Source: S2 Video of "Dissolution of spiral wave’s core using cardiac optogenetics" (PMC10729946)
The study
The authors use simulations and Langendorff-perfused hearts from α-MHC-ChR2 transgenic mice, whose heart muscle carries a light-gated cation channel, to study how ventricular arrhythmias respond to global blue light of different intensities and durations.

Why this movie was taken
It is the whole-heart counterpart of a simulated spiral wave under light. Arrhythmia was induced by electrical pulses, with low potassium and pinacidil to sustain it and blebbistatin to reduce contraction. Three LEDs (460 nm) around the bath gave one pulse of 3.44 µW/mm² for about 5 s. The voltage-sensitive dye Di-4-ANBDQPQ reports membrane voltage; the signal was divided by the recorded stimulation light. Single panel: heart surface in false colour on white; brighter colours are higher signal, presumably more depolarised. The colour bar range differs between the first and last frames, so absolute colours may not be comparable. Axes appear to be pixels (133 µm each). Recorded at 1 kHz; printed frames 2800 to 3299, so 1 ms per frame if none were skipped. Timing relative to light onset is not printed.

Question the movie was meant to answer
How does electrical activity across the heart surface behave over time during dim, prolonged global illumination?

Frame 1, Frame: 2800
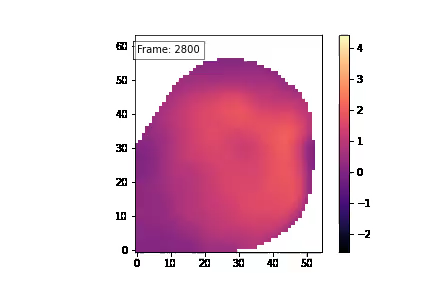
The ventricular wall of this mouse heart is an excitable sheet of cardiomyocytes joined by gap junctions. Normally each cell fires when current from depolarised neighbours opens its sodium channels, then potassium currents repolarise it, and its refractory period keeps the wave moving forward. In arrhythmia, a wave can re-enter recovered tissue and keep circulating. Pinacidil favours this by opening ATP-sensitive potassium channels, which shortens the action potential and lets cells recover sooner. These myocytes also carry ChR2, which passes inward cation current under blue light. Dim, sustained light should hold the membrane partly depolarised, probably leaving fewer sodium channels available and changing how waves conduct or survive. The experiment asks which outcome follows across the whole surface.

At this instant the tissue is unevenly polarised: a broad central region and one flank give a higher dye signal, presumably depolarised, while much of the margin and the opposite flank are lower, nearer rest or recovering. The gradients are mostly gradual, with no sharp wavefront. A small, slightly lower patch inside the depolarised region could be recovering myocardium, a pivot for re-entry, or uneven dye signal. One frame cannot give propagation direction, show rotation, or tell whether the light is on.

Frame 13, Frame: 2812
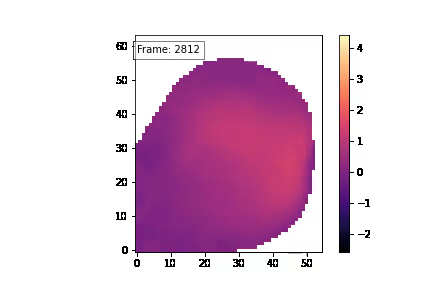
The ventricular myocardium is repolarising: over about 12 ms the depolarised area loses signal and shrinks, and no new activation front enters. Outward potassium current is presumably winning in these myocytes, through the fast repolarising currents of mouse ventricle plus the ATP-sensitive channels opened by pinacidil. ChR2 inward current would oppose this if the light is on, but the frames cannot separate the two.

Recovery is not uniform. Tissue on the already low flank and the adjoining lower wall falls first, while the upper central region and especially the opposite flank stay high longest, and that flank fades clearly only in the last few milliseconds. The late regions either fired later or have longer action potentials; without seeing the upstroke, either is possible.

The small low patch blends in as its surroundings fall to its level, with nothing turning around it, which weakens the pivot idea. The recovered wall may now be regaining excitability, open to another wave.

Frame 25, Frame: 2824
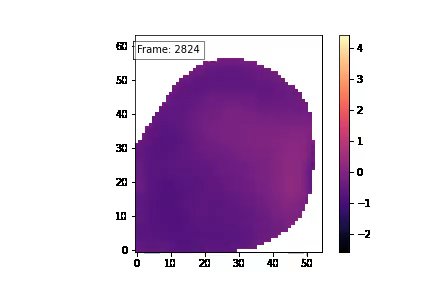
The ventricular wall is completing a nearly synchronous repolarisation. The signal falls steadily across the whole visible face, from roughly 1 to near 0 on the late flank and to below 0 on the early-recovering side, while the gradient between them persists. The late cells still lag, consistent with later activation or longer action potentials, and gap-junction current from recovered neighbours probably helps pull them down.

By the end no strongly depolarised tissue remains on this face. A rotor turning here would always keep some tissue excited, so this argues against one during this interval. The arrhythmia could be sustained on the unseen side or deeper in the wall, or by repeated focal firing.

At the outer edge of the early-recovering flank, a thin strip is now slightly higher than the myocardium just inside it. These cells had the longest time to regain sodium-channel availability, so this may be the foot of a new wave, but the difference is too small to call activation yet.

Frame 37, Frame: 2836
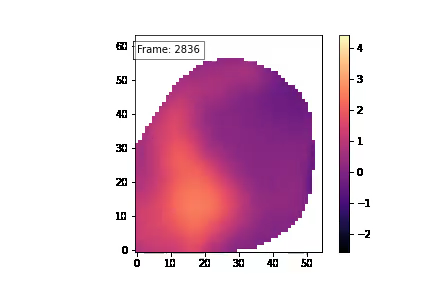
A new activation wave is crossing the ventricle, so the thin higher strip on the early-recovering flank was indeed its foot. Within about 6 ms, cells at that margin and in a patch just inside it depolarise. The two areas then merge into a band advancing toward the centre at very roughly 0.2 to 0.3 m/s, plausible for mouse ventricle in arrhythmia. Sodium-channel current, passed ahead through gap junctions, presumably drives it. The inner patch could be a breakthrough from deeper wall or simply a stronger part of the wave from the margin.

A weaker arm also runs along the upper wall, while the upper central tissue and the late flank stay low. Both were slow to repolarise, so incomplete sodium-channel recovery may be slowing entry, but the front may simply not have arrived.

Cells at the original margin are already declining behind the front, giving the wave a clear direction. It enters from the edge of view, compatible with re-entry out of sight or a repeating focus.

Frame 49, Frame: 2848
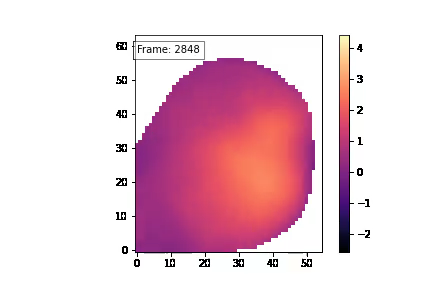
The activation wave has swept across the ventricle as a travelling pulse and is now exciting the late flank. Its peak moves about 3 mm in 12 ms, roughly 0.24 m/s, with no obvious slowing, so the late-recovering myocardium was excitable and the front simply had not arrived. Behind it, cells on the flank of entry fall back to near 0, consistent with short, pinacidil-abbreviated action potentials.

The weak upper arm proves to be a second wavelet: it runs along the upper wall, turns down the late flank, strengthens and merges with the main wave. Upper central tissue between them reaches only about 1, perhaps from incomplete sodium-channel recovery or from optical averaging through the wall.

A marker, presumably the authors' detected phase singularity, appears briefly at the late margin as the arms converge, then vanishes. I see no rotation there; a short-lived wavebreak or an edge effect of the analysis fits. The next question is whether the wave leaves or turns back.

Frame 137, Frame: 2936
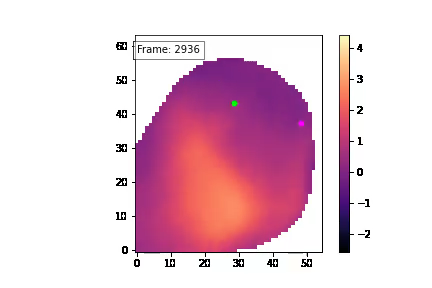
The ventricle is firing repeatedly: the entry flank fires at about 2829, 2877 and 2926, 48 to 49 ms apart (roughly 21 per second), within the 24 ± 5 Hz reported for pinacidil-sustained arrhythmia in ChR2 mouse hearts (PMC6277892). No wave has turned back so far. The second one crosses from the early-recovering flank, excites the lower late flank, runs up it, and fades in place. After 18 to 24 ms of quiet, a new foot appears at the entry flank. Each time about 4 mm of that flank fires within 1 to 3 ms, so the wave probably arrives broadside from tissue out of view. That would suit circulation through the unseen back wall or a repeating focus.

A narrow strip at the late margin rises alone from about 2864 to 2876 without exciting its neighbours, so motion or a signal from outside the ventricle is likelier than a new wave.

Successive waves differ. The current one is strong in the lower wall, with the lower late flank rising slowly ahead of its main peak, but its upper end stops short of the upper wall. Residual depolarisation or incomplete sodium-channel recovery could explain this. A marker, probably a singularity, has stayed near that open upper end since 2928, consistent with a broken front; a second one, at the late margin, appears only in the last millisecond. No rotation is visible yet.

The myocytes still repolarise between waves, so any ChR2 current present has not produced sustained depolarising block here.

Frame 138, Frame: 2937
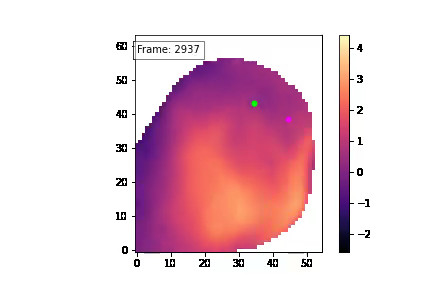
The ventricle receives an abrupt disturbance that is probably not a propagating wave. Within 1 ms the lower late margin jumps from about 1.3 to 2.9 while the opposite entry margin drops from about 0.3 to -0.5, and the late margin joins the central crest into a U-shaped high region. Conduction at 0.2 to 0.3 m/s covers only about 0.3 mm in that time, and the entry margin had been falling by only 0.1 to 0.25 per ms, so neither spread of activation nor ordinary repolarisation explains the pair of changes.

Opposite shifts on the two flanks at the same instant suggest something imposed from outside. An electric field pulse can depolarise one side of a heart and hyperpolarise the other; a switch in the blue light that the correction did not fully remove could also distort the dye signal. The movie does not print either event, so I cannot choose.

Underneath, the crest in the lower wall keeps its course. The two presumed singularities jump toward each other, from about 2.7 to 1.5 mm apart, in the same millisecond. That step probably reflects the disturbed signal in the phase analysis, so it should not be read as real tip motion or approaching annihilation.

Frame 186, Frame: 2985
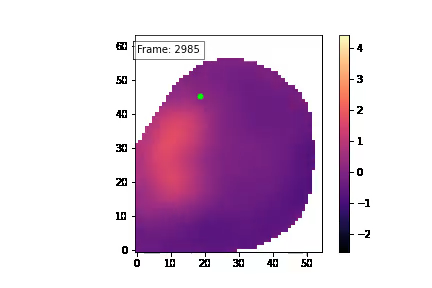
The ventricle now shows evidence of re-entry on this face. The opposite jumps on the two flanks peak at 2938 and are gone by 2940, confirming a brief imposed disturbance, while the wave itself continues. From about 2947 excitation pushes upward between the two singularities into the upper wall. A weak depolarisation then passes over the top of the surviving one, reaches the upper entry-side margin by about 2977, and fires the entry flank by 2983, some 57 ms after that flank last fired. The tip meanwhile drifts about 2.4 mm toward the entry flank.

The singularities did not annihilate: they separated to about 3.7 mm, and the late-margin one disappeared near the edge at 2956, probably leaving view. Whether the disturbance helped start this turn is unclear, since the front was already broken before it.

The returning limb reaches only about 0.5 to 1, perhaps because sodium channels there are incompletely recovered. The entry flank now fires in sequence from above downward at roughly 0.5 m/s, whereas earlier sweeps fired it almost all at once, so a visible surface route fits this beat better. The speed is about twice that of the crest elsewhere but close to the 0.44 m/s of a mouse ventricular model (PMC7840178), so conduction along fibres could suffice; deeper tissue may still contribute. Most other myocytes have repolarised, leaving excitable tissue ahead.

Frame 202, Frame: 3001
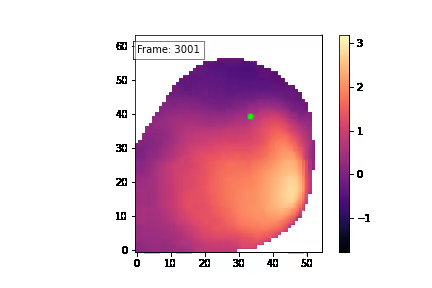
The ventricle is carrying the re-entrant wave through another half turn, which strengthens the case for rotation on this face. After the entry flank fires, the crest runs down and across the lower wall at about 0.25 m/s, then excitation climbs the late flank. The singularity shifts about 2 mm toward the centre in 5 to 8 ms, then stays almost still while the wave bends beneath it and up its far side, as expected of a tip pivoting around a core.

The late flank again rises ahead of the arriving crest: a separate peak appears there by 2999, about 1.7 mm beyond the crest, before the colour bar is rescaled. Deeper or hidden tissue probably helps excite it. The upper wall falls below 0 and the entry flank returns near 0, presumably restoring sodium-channel availability ahead of the tip.

The late flank refires about 59 ms after its previous activation, longer than the 48 to 49 ms between the earlier sweeps. The slow, weak return limb over the upper wall may explain the delay.

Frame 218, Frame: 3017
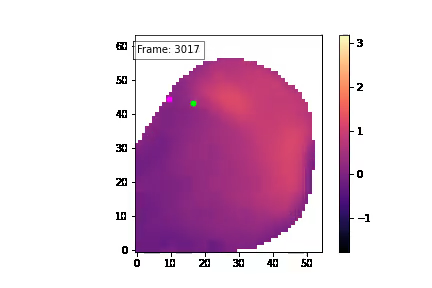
The ventricle completes the upper half of the turn: excitation climbs the late flank, enters the upper wall and bends over the top toward the entry side. Upper myocytes rise from well below 0 to about 1 by 3012, so they had recovered enough excitability to carry the returning limb. Meanwhile the lower and central wall repolarises toward 0, and the late flank fades from nearly 3 to about 1.

The tip stays put until 3004, then travels about 1.9 mm toward the entry side in 8 ms. That nearly matches the wave's own speed, so my picture of a tip pivoting on a still core was too simple: this rotor meanders widely.

After 3012 the limb nearly stalls and weakens, leaving a small excited patch. Incomplete sodium-channel recovery or front curvature could make its current too weak for the tissue ahead. A second singularity appears at the entry-side margin, about 0.9 mm from the tip. If opposite in sign, it could annihilate the tip, but an edge artefact is possible. Re-excitation of the entry flank is not yet visible.

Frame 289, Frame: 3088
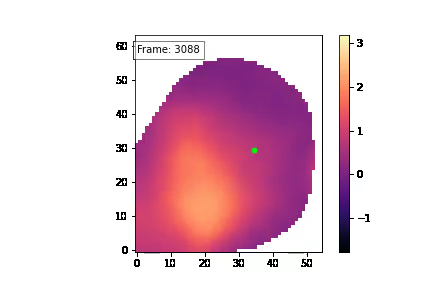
The ventricle sustains re-entry through the stalled limb seen at 3017, then completes a full turn on this face, the clearest evidence yet for a rotor. The limb fades to about 0.6 and lingers some 14 ms before the entry-side margin next to it fires at about 3027 to 3031, so this passage was slow and nearly failed, or had help from hidden tissue. Excitation then crosses the lower wall by 3040, climbs the late flank and bends over the upper wall. By 3076 it runs down the entry-side margin, and by 3082 that flank has fired again. This circuit takes about 45 ms, against roughly 57 ms when re-entry first appeared, perhaps because the path is shorter or the tissue ahead has recovered better.

The tip was not annihilated. It stays within about 1.1 mm from 3040 to 3082, so "meanders widely" was too general; it then shifts about 1.6 mm toward the centre by 3088. A late-margin singularity, present from 3046 to 3070, slides down the edge and vanishes, probably a partner leaving view.

The visible return limb at 3070 to 3076 reduces the need for a hidden source at the entry flank, though hidden tissue may still contribute. Upper myocytes reach only about 1, so this limb remains the weak link. Any ChR2 current has not blocked recovery or stopped re-entry here.

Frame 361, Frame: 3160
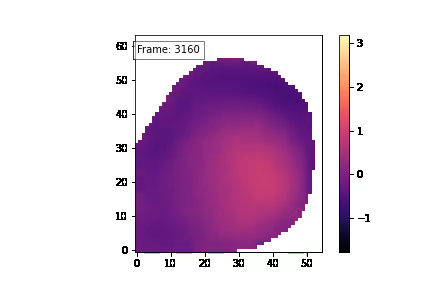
The ventricle makes one more turn of re-entry and then loses it on this face. The wave climbs the late flank by 3112, bends over the upper wall at about 3117 and strongly re-excites the entry flank by 3128 and the lower wall by 3134. The signal there exceeds 3, probably because those myocytes had fallen to about -0.6 and regained sodium-channel availability.

The next upward turn fails. The crest slows from about 0.3 to 0.1 m/s as it nears the late flank. The lower late flank fires once more, 45 ms after its last activation, but the upper late flank, which fired about 35 ms earlier, rises by only 0.3. The upper wall, excited about 23 ms earlier, simply goes on repolarising. The wave therefore probably met refractory cells on its way up. The tip holds still until 3127, edges about 0.8 mm toward the late margin by 3136, then darts about 1.7 mm in 3 ms and is gone at 3140, last seen about 0.6 mm from the edge. Leaving the visible face is the simplest reading; annihilation with an unseen partner would look the same.

By 3160 only a repolarising remnant remains. This could be termination, but an earlier quiet spell ended with a new wave, and any contribution from ChR2 remains unproven.

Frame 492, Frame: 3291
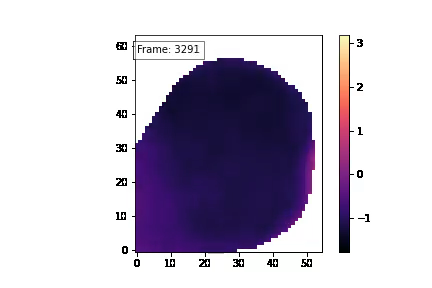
The ventricle is now electrically quiet on this face, so the failed turn at 3160 was probably the end of the arrhythmia here. As the remnant fades, no new front, crest or singularity appears for about 130 ms, more than twice the longest earlier circuit. Without a returning front, potassium currents can carry the myocytes toward rest: the average signal falls from about -0.2 at 3165 to about -1.2 by 3204 and levels near -1.3 by 3240. A ripple of about 0.3 every 20 ms rides on it at the same moment across the whole face and was equally present during the arrhythmia, so it is probably mains pickup, not beats.

Troughs between waves reached only about 0.5 to -0.8, so repolarisation there was probably partial, leaving some sodium channels inactivated, although baseline drift or the end of a light-driven current could contribute to the drop.

A narrow strip of the late margin rises from about 3274, peaks near 1 and fades, while tissue just inside stays low. The same strip rose alone near 2864 and 3068, about 205 ms apart and out of step with the ventricular waves. Motion or a signal from outside the ventricle, perhaps a slowly beating atrium, fits better than ventricular activation.

In ChR2 mouse hearts, sub-threshold light prolongs action potentials and refractoriness (PMC9054908), so ChR2 current may have helped that last turn fail, but spontaneous termination would look the same. Lasting ChR2 depolarisation is not evident.

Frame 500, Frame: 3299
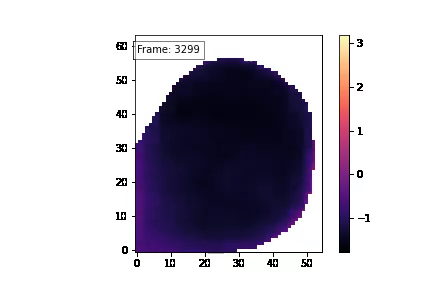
The ventricle stays quiet. The signal falls by about 0.2 across nearly the whole face at once, but this is the downward half of the 20 ms ripple, whose troughs have stayed near -1.4 since about 3244. The level is therefore steady, with no sign of further repolarisation or continuing drift. No front, crest or singularity appears, and about 160 ms have now passed since the late flank last fired, almost three times the longest circuit seen. The late-margin strip is fading without recruiting its neighbours, so it still looks unrelated to ventricular conduction.

A flat relative dye signal cannot give the absolute resting potential, so a small, steady ChR2 depolarisation could persist unseen.

Over the movie, then, re-entry drifted, met poorly recovered muscle and ended without visible lasting depolarisation. ChR2 current plausibly weakened sodium-channel recovery, but proving that needs light timing and unlit controls.

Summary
The ventricular wall is a sheet of coupled myocytes in which sodium current launches each wave and potassium currents restore excitability. Pinacidil presumably shortens recovery enough for re-entry. From 2800 to 2824 the visible face repolarised; then waves swept it from one flank at about 2829, 2877 and 2926, at about 0.24 m/s, with broken fronts by 2928. At 2937 to 2939 the two flanks jumped in opposite directions and recovered by 2940, a disturbance imposed from outside, not conduction. From about 2947 excitation curved back through the upper wall and refired the entry flank after 57 ms. Later turns took about 45 to 54 ms while the tip drifted. After re-exciting the lower wall at about 3134, the next wave slowed, fired the lower late flank and failed to climb further, probably against refractory cells; the tip ran to the late margin and vanished at 3140. No new wave followed, and the signal settled near -1.3 by 3240. Silence lasted about 160 ms from the last activation, longer than any circuit seen.

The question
The movie answers this partly. It clearly shows repeated, variable waves (2829 to 2940), drifting re-entry (about 2947 to 3136), a failed turn (3136 to 3160) and quiet (to 3299), without visible lasting depolarising block. The paper's simulated spiral at 30 µW/mm² instead gives way to a broad, sustained depolarisation before going quiet. If these frames fall within the pulse, activity persisted as unstable re-entry and then self-extinguished. ChR2 current could have slowed sodium-channel recovery, but termination by drift or chance looks the same. Light onset is not printed; the 2937 disturbance could be the light switching or an electrical pulse. Only about 0.5 s of a roughly 5 s pulse is seen, and there is no unlit control. One surface view cannot exclude hidden activity, and relative dye signal cannot measure a small, steady ChR2 depolarisation.

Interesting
1. Regional troughs stayed between about 0.5 and -0.8 during the arrhythmia but the face settled near -1.3 afterwards. Myocytes may never have fully repolarised between waves, keeping sodium channels partly inactivated. Confident of the drop, unsure of its cause: drift, motion or the end of the light could contribute. Microelectrodes or ratiometric dye recordings, with and without light, would test it.

2. In the central wall seven successive waves alternated in size (about 2.2, 1.7, 2.4, 1.9, 2.6, 1.3, 2.5), and removing the 20 ms ripple does not abolish this. It could be alternans, which sub-threshold light increases in ChR2 mouse hearts, making re-entry less stable (PMC9054908, at much brighter light). The tip passing nearby could explain the small waves at about 2990 and 3090, and other regions did not alternate so cleanly. Moderate confidence in the pattern, low in the cause. Longer recordings and paced restitution curves would separate these.

3. The entry flank fired almost at once in the early sweeps but from above downward over 7 to 10 ms once re-entry appeared, while the upper return limb was repeatedly weak. The route may have moved from hidden tissue to the visible face, with the upper wall its slowest part. Moderate confidence in the pattern, low in the mechanism. Panoramic mapping with transmural electrodes would test it.

